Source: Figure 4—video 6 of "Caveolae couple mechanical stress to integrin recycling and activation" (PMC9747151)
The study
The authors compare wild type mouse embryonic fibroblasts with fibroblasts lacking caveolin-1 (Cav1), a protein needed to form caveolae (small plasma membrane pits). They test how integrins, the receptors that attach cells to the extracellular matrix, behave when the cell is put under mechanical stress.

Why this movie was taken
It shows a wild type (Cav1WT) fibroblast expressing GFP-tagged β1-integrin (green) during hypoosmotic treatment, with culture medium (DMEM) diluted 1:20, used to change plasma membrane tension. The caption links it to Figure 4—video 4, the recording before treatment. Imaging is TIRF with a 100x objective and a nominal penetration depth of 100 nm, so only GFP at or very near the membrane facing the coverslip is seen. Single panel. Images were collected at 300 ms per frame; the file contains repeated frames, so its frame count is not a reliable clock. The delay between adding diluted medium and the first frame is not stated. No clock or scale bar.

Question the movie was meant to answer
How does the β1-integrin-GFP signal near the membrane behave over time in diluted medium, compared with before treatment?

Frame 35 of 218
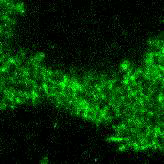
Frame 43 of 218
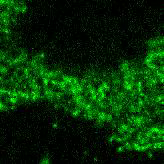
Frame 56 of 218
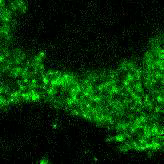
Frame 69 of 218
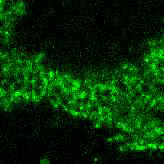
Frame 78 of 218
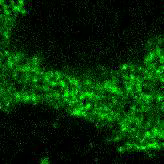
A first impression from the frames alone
Β1-integrin is lost from one patch of ventral membrane while nearby adhesions keep theirs. Seen: the broad region's interior falls much faster than the cell. My notes put it at about 86% of its start at frame 35, 71% at 112, 57% at 142 and 45% at the end, while the whole cell keeps about 77%. A dim strip above the lobe is recognisable by about frames 111-142 and remains to the end, yet the lobe's clusters and edge band stay bright beside it. The fall is uneven, with a large drop between frames 112 and 142 and then a near plateau to 180, which uniform bleaching does not predict. Known: TIRF signal drops with small rises of the membrane, and dilution swells cells. Inference: unanchored membrane between adhesions may be lifting or trapping fluid, or unbound receptors may be removed by endocytosis while matrix-bound ones are spared. Uneven illumination could contribute.

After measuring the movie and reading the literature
A patch under the cell dims faster
In one fibroblast in diluted medium, a strip of the underside loses about 40% of its integrin glow while the whole cell loses about 22%, but three of four untreated movies contain dimming patches at least as strong, so neither dilution nor loss of receptors is shown to be the cause.

The tests that decide this finding came out against it. If dilution made the patch, untreated cells should lack one. Using the same strip-sized window, 3 of 4 untreated movies have a patch as strong or stronger: video 3 at 0.59-0.64 of its cell, video 1 at 0.50 and Cav1-null video 2 at 0.08. The last two are longer recordings in which cells or vesicles may move. If adhesions were spared, they should keep their signal, but the lobe falls to 0.79, exactly like the cell (0.78), and the brightest pixels of both strip and lobe lose most (0.49 and 0.69). Whether the membrane rose or receptors left cannot be tested, because the movie has no height marker or surface-specific tag.

What is seen is a real but moderate regional fall. In the 51 unique images of this one cell, the strip above the lower lobe keeps 0.60 of its signal against 0.78 for the whole cell. Relative to the cell it drops from 0.89 near frames 108-116 to 0.75 by about 142 and then stays flat, although a straight line fits slightly better than a step. Drift is too small to matter. The strip was picked after looking, is among the lowest 3% of windows, and another interior place ends equally dim.

One result favours an osmotic effect: the same cell before dilution has no comparable patch (lowest window 0.87; matching place 1.07), and 2 of 2 treated movies have one. That is one paired cell with approximate alignment, against three untreated counterexamples. I had read the parallel fall of background and clusters as membrane lifting; ordinary windows in every movie tested show the same, so I withdraw that. In video 3 the patch returns with the whole cell's brightness in the last unique image, which hints at focus or height but could be a time gap.

The source paper plots intensity traces in diluted medium, one with a fall and plateau, but no regional map. At this 1:20 dilution its fixed wild type cells show more active β1 staining at 10-20 min, a different measure and time. The nearest outside paper opened, PMC4490354, shows ventral water pockets when isotonic medium is restored, the opposite step.

Conclusion: ordinary patchiness of near-membrane signal is most likely (about 75%, mechanism untested); dilution-driven lifting about 10%. What is new is one strip in one cell, of low interest without a membrane marker and isosmotic repeat.

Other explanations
(a) Local lifting or fluid trapping caused by dilution: about 10%. For: patch in 2 of 2 treated movies, none in this cell before treatment. Against: 3 of 4 untreated movies have one. Floor and bright pixels falling together in the strip (0.51-0.65) does NOT support lifting: the same near-equal fall is found in ordinary windows of every movie tested (median floor/bright ratio 0.94-0.99), and the fixed-pixel test shows bright pixels losing most. 
(b) Endocytosis of free receptors with bound ones spared: about 7%. For: clusters turn over; paper argues for faster cycling. Against: bright pixels and the lobe adhesions are not spared. No surface-specific signal, so untestable here. The paper finds MORE active β1 staining in WT after 1:20 dilution at 10 min, a later time and a different measure. 
(c) Uneven illumination or bleaching: about 5%. For: whole-cell fall of 22%. Against: no such loss at that place in video 4 (0.99), though laser settings may differ; the plateau is not simple bleaching. 
(d) Drift or file repetition: about 3%; excluded as main cause.

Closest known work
PMC9747151 (source; opened): same movie, reports larger intensity changes in diluted medium; differs in having no regional measure. PMC4490354 (opened), nearest outside paper: micron-scale water-filled ventral invaginations at low-adhesion central sites when isotonic medium is RESTORED after hypo-osmotic medium, also in Cav1 knockout cells; same idea of local detachment, but opposite osmotic step, membrane marker, and shapes not seen here. PMC10787898 (opened): basal membrane height fluctuations by interference reflection during HeLa de-adhesion; no integrin or dilution in the passages read. PMC5603536 and PMC10579240: abstracts only. Left as new: only one strip in one cell, without a demonstrated cause.

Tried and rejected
Proportional dimming of floor and clusters as evidence for height, used in my first draft (about 26 nm): withdrawn, since it is found in ordinary windows. 'A punctum beside the video 3 patch keeps 0.91': withdrawn as evidence of sparing; puncta move between images and two other neighbours fall to 0.59 and 0.67. Drift and repeats. Idea that places newly gained since video 4 fade first: correlation 0.03-0.10. Step better than line: no. Alignment of videos 4 and 6 is approximate (11 px globally, 18 px at the lone filament). Minimum at the image border discarded.

